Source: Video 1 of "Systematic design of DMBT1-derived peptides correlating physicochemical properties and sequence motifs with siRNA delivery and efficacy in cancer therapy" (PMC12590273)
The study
The authors design cell-penetrating peptides based on the human protein DMBT1, mix them with siRNA to form non-covalent complexes, and test how these complexes behave in cultured cancer cells.

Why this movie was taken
It is one of six live movies, one per peptide; this one is peptide HE25 (from the caption; no peptide label is visible in the frames shown). Human A375 melanoma cells carry a GFP early endosome marker (BacMam; green) and were given Alexa Fluor 555-labelled control siRNA (red, 50 nM) complexed with HE25. Cells were incubated with complexes for 30 min, washed and reseeded before imaging, so clock zero is not the moment of first contact. Single panel: red and green merged over bright field/phase, so overlap can look yellow to orange. IncuCyte, 20x. Printed clock 0 h to 21 h 52 min; the caption says every 30 min, but the file has only about 24 distinct frames. Scale bar 200 µm; field 0.79 x 0.58 mm.

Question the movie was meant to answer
Where is the siRNA signal relative to the cells and the green early endosome marker, and does this change over time?

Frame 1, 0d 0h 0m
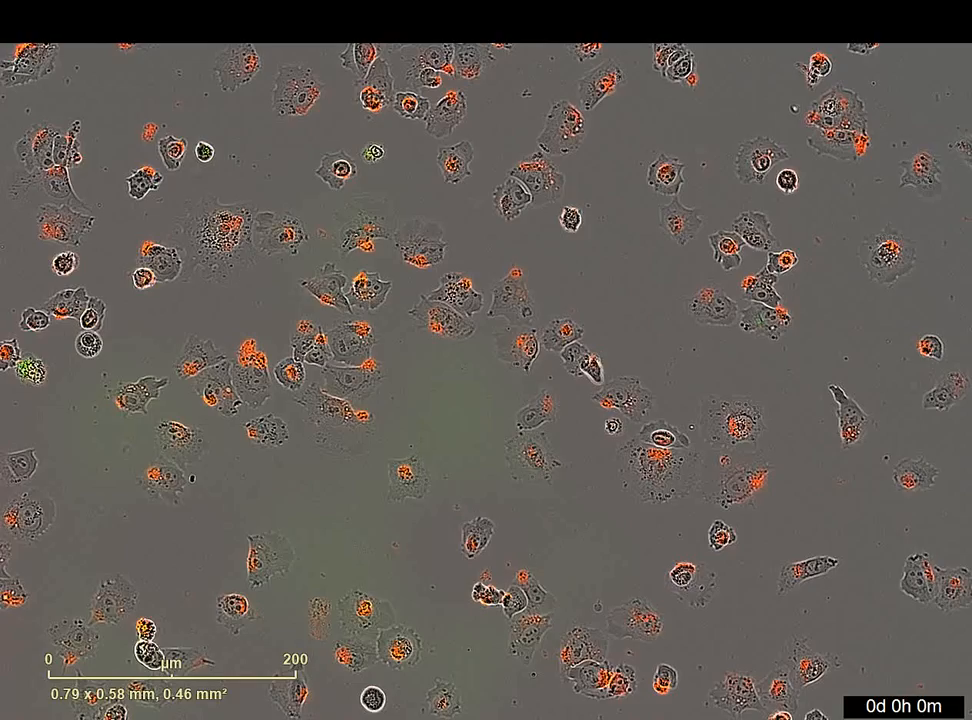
A375 melanoma cells are processing siRNA complexes they met before the clock began. HE25 holds the siRNA non-covalently, and complexes of this kind usually bind the cell surface and enter largely by endocytosis. Cargo then normally passes from early endosomes to late endosomes and lysosomes. To silence a gene, siRNA must escape into the cytosol and load into the RISC complex. The movie asks where the labelled siRNA sits as this sorting proceeds, though Alexa Fluor 555 reports the dye, not intact or active siRNA.

Loading is already widespread: most cells carry siRNA signal, concentrated in grains and clumps rather than spread through the cytoplasm. Many clumps lie beside the nucleus, which suggests vesicles gathered there, while others sit at cell margins and may still be surface-bound. A few lie off any visible cell, so they may be free aggregates or reflect channel misalignment.

Most cells have reattached and spread, although some remain round. The endosome marker is clear in only a few rounded cells, probably because BacMam expression is low or uneven; the broad haze covers cell-free areas too and is background. Lack of overlap therefore cannot yet exclude siRNA from early endosomes.

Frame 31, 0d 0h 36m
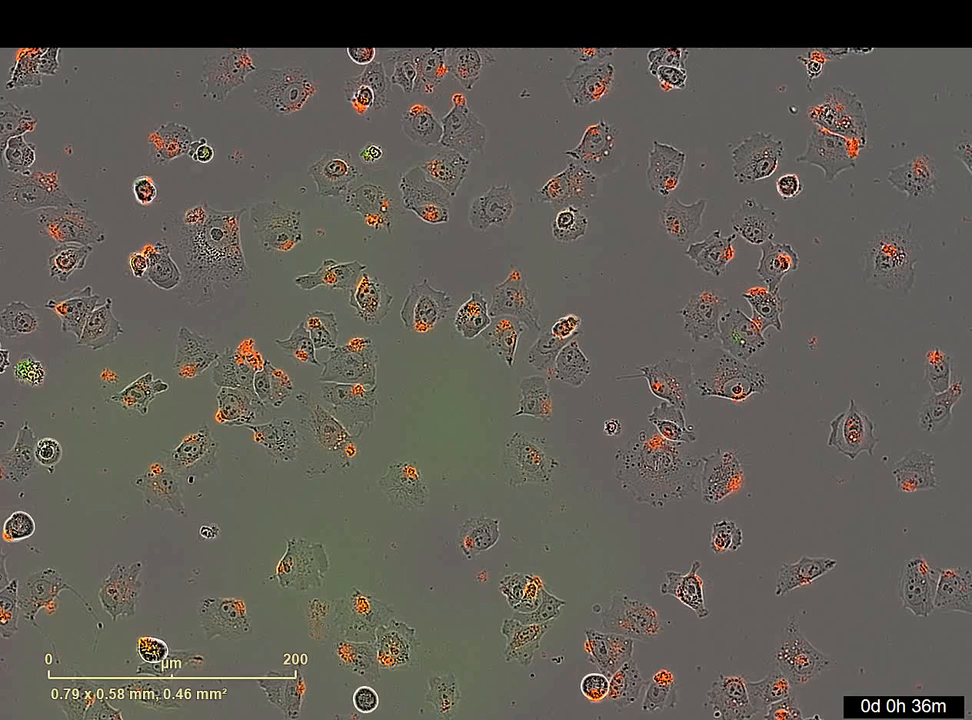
The A375 cells are still spreading and starting to migrate while they hold on to their siRNA cargo. Fewer cells are rounded than at the start, and many have shifted by a fraction of a cell length or more, so individual tracking is uncertain. Where cells can be matched, siRNA clumps remain beside the nucleus or at the same cell edge, consistent with cargo held in vesicles or firmly bound to the membrane. No cell shows clear diffuse cytoplasmic signal, but a small escaped fraction could be too dim to see here.

One clump that lay just outside a cell now overlaps that cell's spread margin, so the cell probably extended over it; uptake is not shown. Another off-cell deposit has stayed in place, probably stuck to the substrate.

The endosome marker is now distinct as a small spot in one spread cell too, largely apart from its siRNA. The broader haze remains background, so sorting out of early endosomes is still unresolved.

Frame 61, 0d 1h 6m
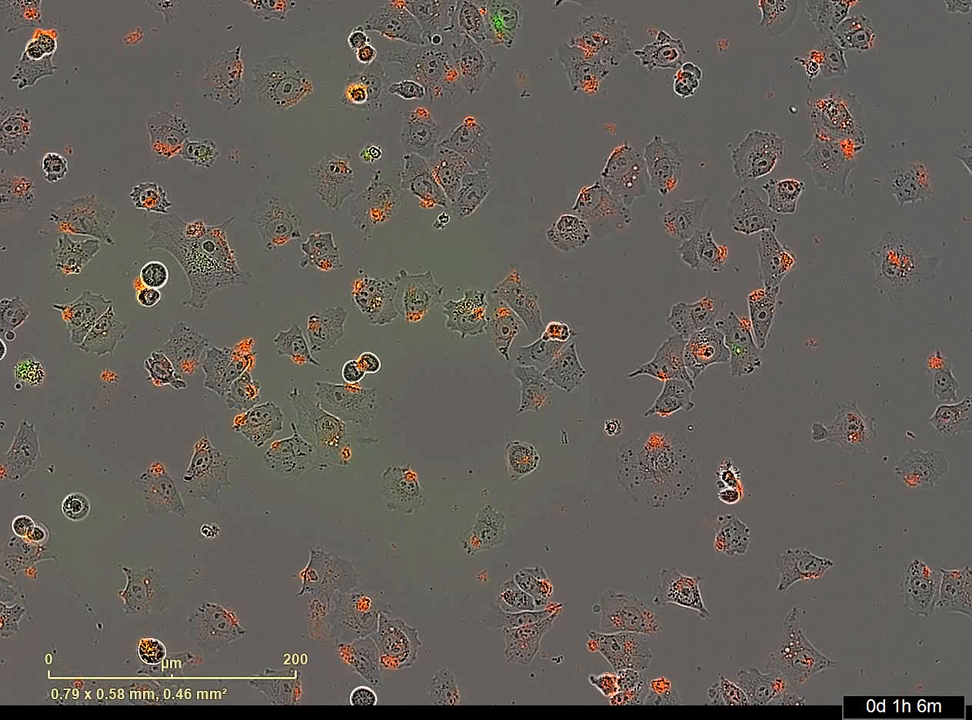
Some A375 cells now appear to be dividing, so their siRNA cargo is being shared between daughters. At the left edge, one large rounded cell has been replaced by two smaller rounded cells in contact, and a spread cell in the left-centre cluster has given way to another such pair. Both fit mitosis, although the half-hour gap hides the division itself and neighbours rounding up together could look similar. In the cluster, siRNA is concentrated where the pair meets. Vesicles are usually partitioned by position rather than counted out, so daughters may inherit unequal doses.

Elsewhere, several formerly rounded cells have flattened, and migrating cells still carry compact siRNA clumps beside the nucleus or at an edge. Vesicular retention therefore remains likelier than bulk escape.

The endosome marker persists in the same few cells; the bright cell at the upper edge was outside the earlier view, so it does not show new expression. Early endosome exit remains unresolved.

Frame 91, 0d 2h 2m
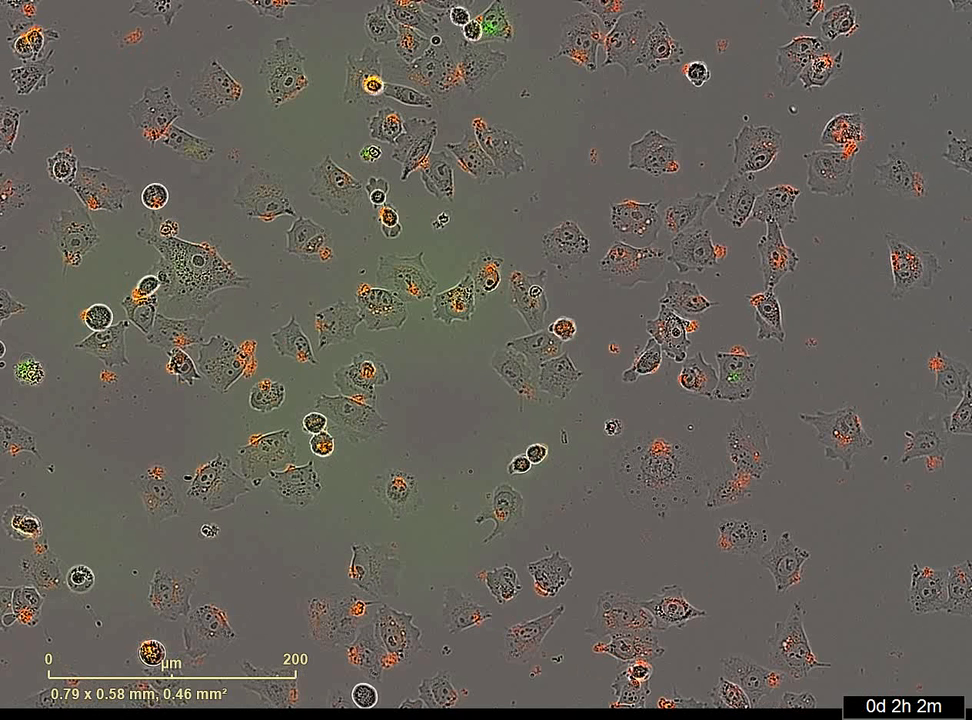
The A375 cells are now cycling and migrating actively, and the siRNA signal they carry is already falling. Displayed siRNA signal across the field is about a third to two-fifths lower than at 0 h. Division shares cargo without changing the field total, so label must also be fading, dispersing or bleaching.

Several cells have given way to paired small round cells. Above the centre, a spread cell with a siRNA clump appears replaced by such a pair, and most of the signal lies in one partner. This fits unequal inheritance of clustered vesicles, although the division itself falls between frames and a neighbour could have moved in. On the right, a rounded doublet with siRNA has probably flattened into two spread cells that still carry grains, consistent with daughters re-adhering after mitosis.

On the large spread cell, a siRNA-rich round body has shifted to the cell's tip, so that cargo may be on its surface or in a small neighbour rather than inside it.

siRNA remains granular, without evident cytoplasmic spread. One right-hand cell keeps its endosome-marker spot apart from a siRNA clump at its margin. Most cells still lack clear marker, so early endosome exit cannot be judged across the population.

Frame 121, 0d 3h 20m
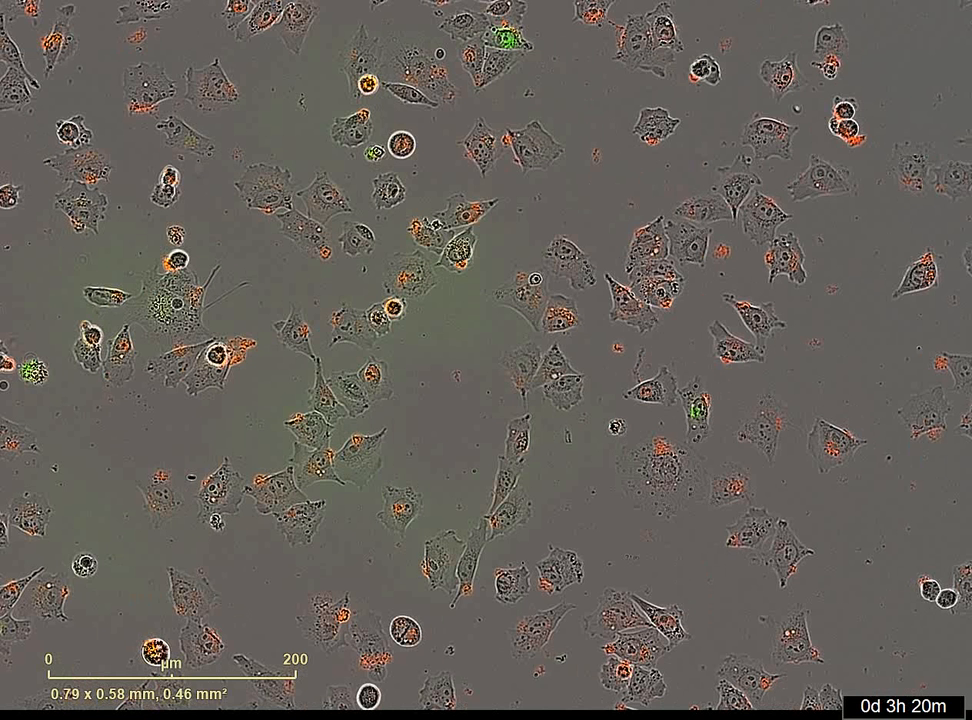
The A375 cells are migrating, rounding and respreading while their visible siRNA, still in grains and clumps, continues to fade. Displayed signal across the field is now about half its starting value, more than redistribution among cells can explain. Some deposits lying off cells have dimmed too, while another has not, so bleaching or loosening of external complexes probably adds to any loss inside cells, and simple uniform bleaching does not fit.

Movement also helps sort cell-borne from external cargo. In the right-centre group, a clump at a cell's edge has stayed in place while the cell moved away, so it was probably stuck to the substrate or shed. The siRNA-rich round body at the large spread cell's tip now sits clear of it, favouring a small neighbour or surface-bound material over internal cargo. The large cell has retracted, leaving thin retraction fibres.

At upper right, a siRNA-rich cell has given way to a round doublet with a large clump against one partner, which fits unequal inheritance. At upper left, a rounded cell has become two-lobed, with siRNA mostly in one lobe; this could be a small pair or one blebbing cell.

The marker-positive cell on the right has narrowed, and its endosome-marker spot now lies beside siRNA. Compaction could explain this proximity; entry into early endosomes is not demonstrated.

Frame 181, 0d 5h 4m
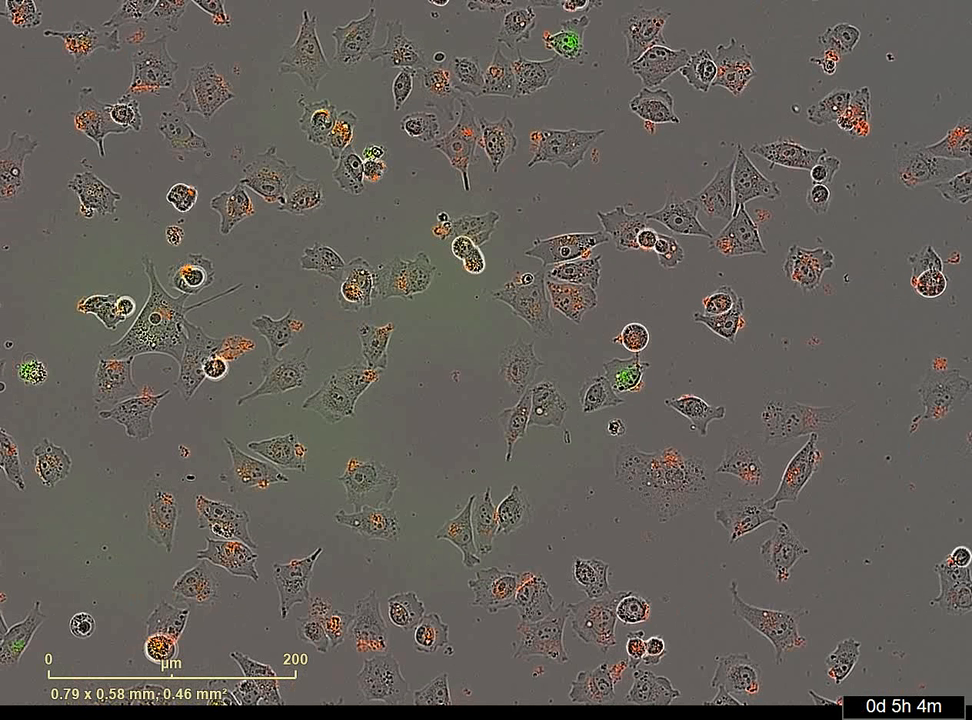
The A375 cells are passing through mitosis and also exchanging siRNA with the substrate. Near the centre, a spread cell with an edge clump rounded up by 4 h 9 min and is now a tight doublet, with more of the siRNA in one partner. Just to its left, a spread cell gave way to a rounded pair, then probably to two flattened daughters sharing a patch of grains. At upper right, the earlier doublet has flattened with most siRNA still in one cell, so unequal inheritance appears to outlast division.

In the right-centre group, the isolated deposit left by an earlier cell has been overrun: a spread cell has shifted onto it, so its grains now lie within that cell's outline. The same cell appears to have left its own edge clump behind. Another long-standing deposit, now displaced by several micrometres, touches a siRNA-rich rounded cell. Migrating cells may therefore both drop and gather external complexes; internalisation is not shown.

The migrating marker-positive cell has turned its reporter up, from a barely visible spot at 0 h to a broad, bright cluster about four times brighter at its peak, while the stationary marked cell at far left brightened far less. Rising BacMam expression is the likely cause. Its siRNA lies mainly at the margin. Because the marker became bright only hours after loading, it could not have reported the cargo's first passage through early endosomes in this cell.

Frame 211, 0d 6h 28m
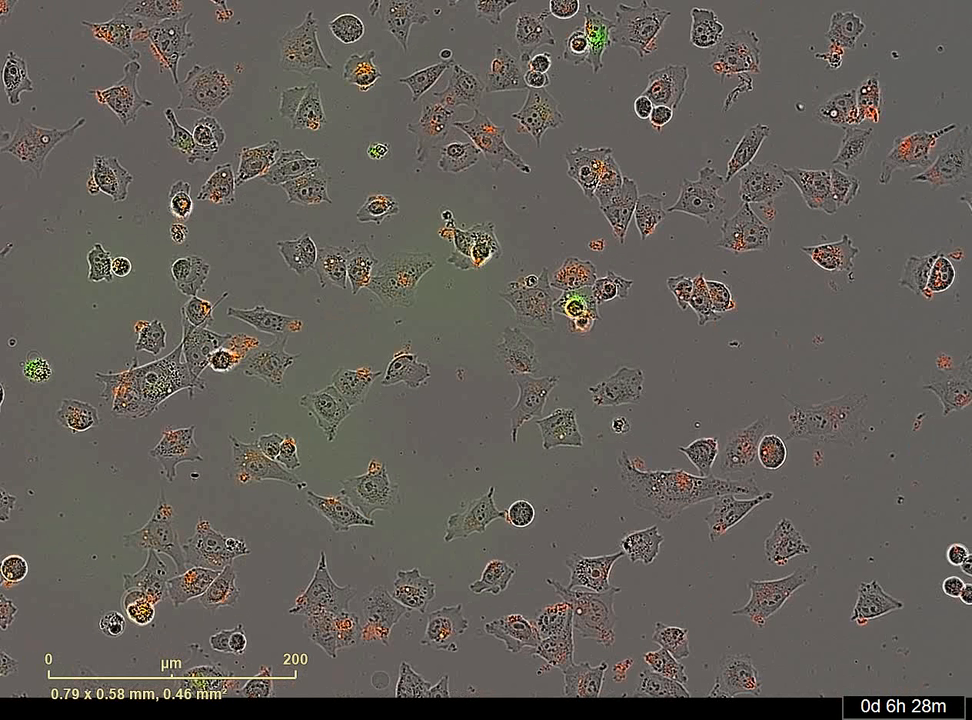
The A375 cells keep dividing, and their movement is also picking siRNA up from the substrate. In the right-centre group, the clump that a cell overran has now shifted about 11 µm from its old resting place, within the moving cell's outline, so the cell is probably carrying it on its surface or inside. The deposit that touched a rounded cell at 5 h 4 min has left its place along with that cell, which suggests it was dislodged or collected.

In the left-centre, a spread cell with an edge clump has given way to two small cells in contact, with siRNA mostly in one; its spread neighbour kept both its perinuclear grains and its edge clump. A cell above the centre now appears as a rounded doublet with siRNA beside one partner. Two more pairs sit at the right edge, with little visible cargo. The divisions themselves fall between frames.

The marker-positive cell on the right has left its place, and a marker-positive spread cell now lies up to the left among siRNA-bearing cells, probably the same one after about 70 µm of migration. A small round siRNA-bearing body lies over it, and another touches its edge. Marker and siRNA overlap there, but a neighbour stacked on top would produce this, so shared early endosomes remain unproven. The granular marker-positive cell at far left has stayed round and in place, which suggests poor attachment or stress rather than mitosis.

siRNA elsewhere remains clumped, without visible release.

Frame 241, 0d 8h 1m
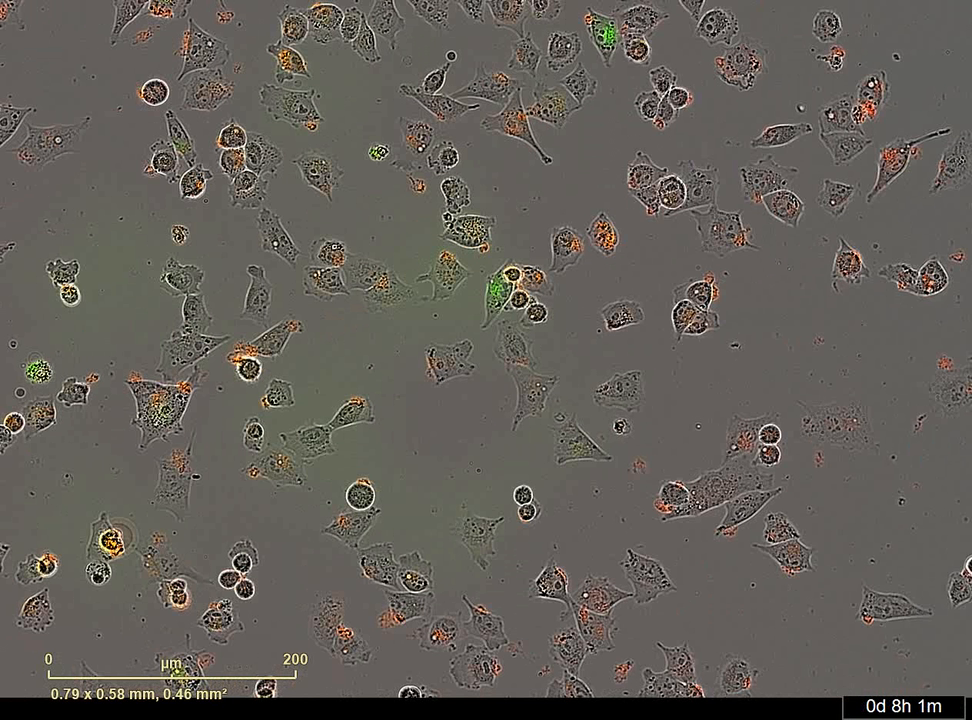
The best-marked migrating A375 cell now argues against the overlap seen at 6 h 28 min. A marker-bright spread cell, probably the same one moved about 65 µm, lies at the edge of the siRNA-bearing group. Its early endosome marker fills much of the body, while small round siRNA-bearing cells sit against its side rather than over it. Stacking of such a neighbour could therefore explain the earlier overlap, though early endosomes may also have emptied in between. The upper marker-bright cell likewise shows siRNA mainly beside its marker-rich area.

Division continues: below the centre and at lower right, single rounded cells have become tight doublets where they stood, a clearer mitotic sequence than most earlier pairs. The left-centre daughters have probably separated, one with a siRNA clump at its edge and the other with little, so unequal inheritance outlasts their contact. Their spread neighbour keeps both its perinuclear grains and its edge clump.

The right-centre cell that overran a deposit still carries that clump, now at its edge.

siRNA remains granular with no visible cytoplasmic spread, consistent with continued vesicular or membrane retention.

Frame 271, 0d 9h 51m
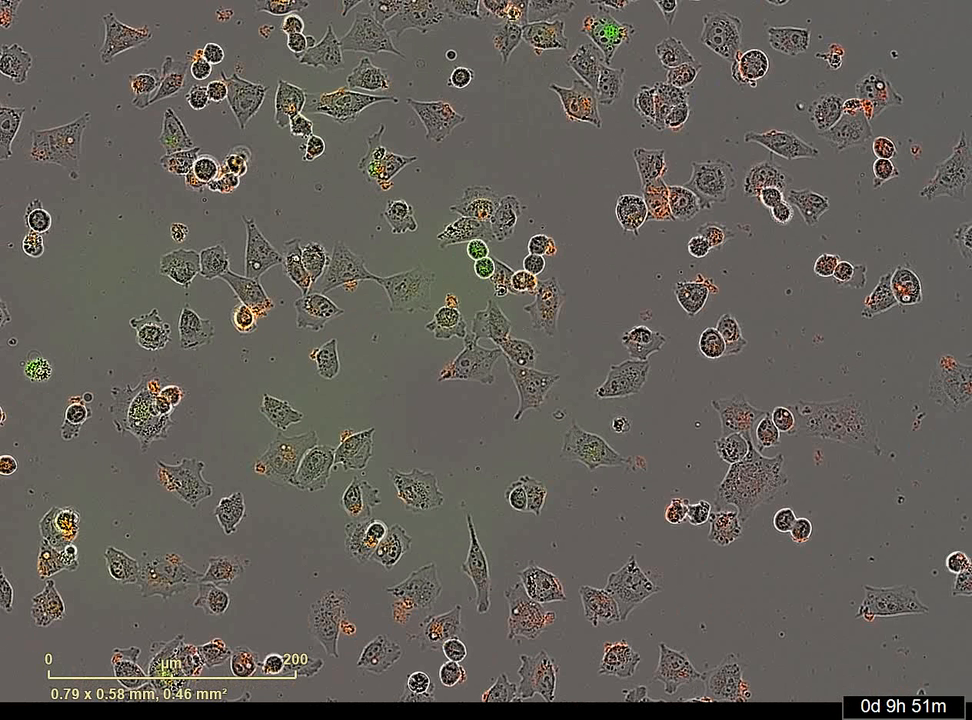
The best-marked A375 cell has probably divided, and its early endosomes went to both daughters. Where it lay spread, marker now fills two touching round cells about 30 µm away, at similar brightness and with little siRNA in either. Dispersed vesicles should split fairly evenly. This also supports the view that siRNA overlap at 6 h 28 min came from stacked cytoplasm or neighbours.

Cargo arrangement may likewise set how siRNA is shared. At upper right, an elongated cell with scattered grains has become a doublet with signal in both partners, whereas a pair near the right edge holds more in one. The doublet below the centre has flattened into two adjoining cells, as expected after division.

One left-centre cell still keeps perinuclear grains and an edge clump. The upper marker-bright cell has siRNA mainly around its marker-rich centre, so the two remain largely separate. No diffuse cytoplasmic siRNA is visible, though weak release could be missed.

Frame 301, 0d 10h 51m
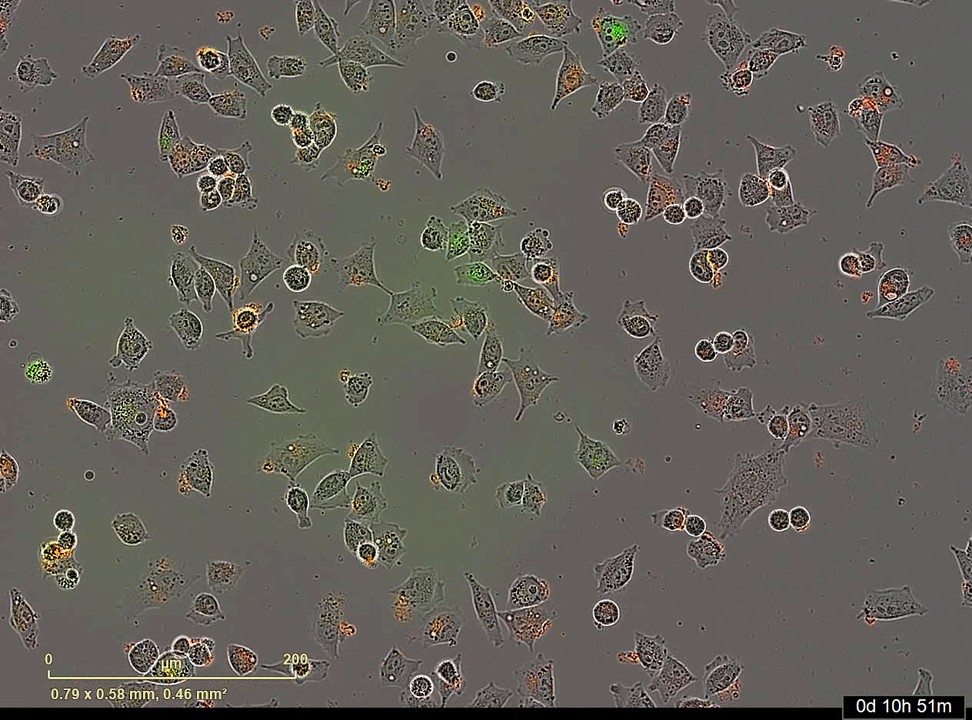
The marked A375 pair has re-flattened, completing a division-like sequence: two touching round cells have become two separate spread cells, both bright with early endosome marker and with little siRNA in either. That supports fairly even partitioning of dispersed endosomes, and shows that a well-marked cell need not carry much cargo.

At upper right, the doublet with siRNA in both partners has also spread into two cells that each keep grains, so shared inheritance outlasts re-adhesion. In the right-centre group, a siRNA-poor spread cell was probably replaced by a round pair, while the adjoining siRNA-rich cell kept its scattered grains. Just to its left, a rounded cell has given way to a pair with a clump outside their outlines. That clump may be surface-bound or shed cargo, or internal cargo displaced by rounding; the frames cannot decide.

siRNA remains granular and largely apart from marker in the brightest cells, with no visible cytoplasmic release. Yet displayed siRNA signal summed over the whole field is now only about a quarter to a third of its 0 h value. Division only spreads cargo among more cells, so it cannot lower that total; degradation or export of the label, loss of complex from surfaces, dispersal below detection and bleaching are all possible.

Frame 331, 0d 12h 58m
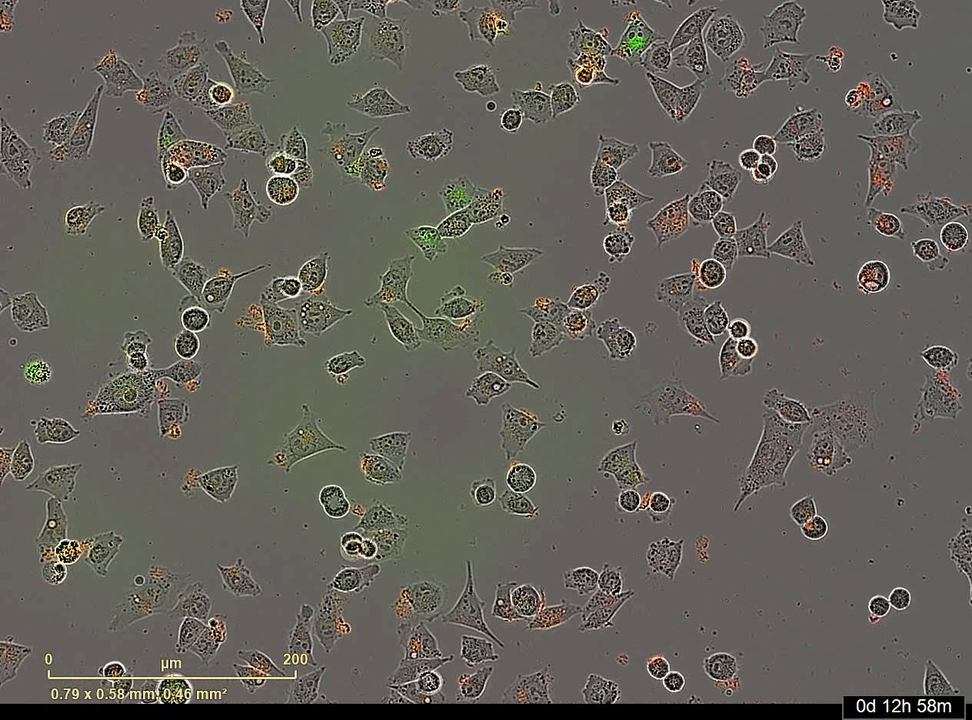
The A375 cells keep cycling between attached and rounded states, and cargo-rich cells appear among those rounding. At upper left, a large round cell with siRNA grains scattered through its outline has probably replaced a flat siRNA-bearing cell in the rounded cluster. This could be entry into mitosis, when vesicles usually lose their perinuclear clustering; scattered grains should be shared more evenly. At left-centre, a siRNA-poor flat cell has given way to a round pair, both with little cargo.

The round cell ringed by siRNA has probably flattened, leaving a ragged patch mainly along and beyond one edge of a spread cell. Much of that ring may therefore have been surface-bound or shed. Nearby, the siRNA-bearing round body that had stayed put since 3 h 20 min now lies between two migrating cells, about 13 µm from its old place. The cells have probably pulled it loose, so an external deposit can be moved by contact hours after loading; uptake is not shown.

The two marker-bright sister cells have migrated and still contain little siRNA. In the upper-left group, endosome marker and siRNA largely occupy neighbouring cells. No cytoplasmic release is visible.

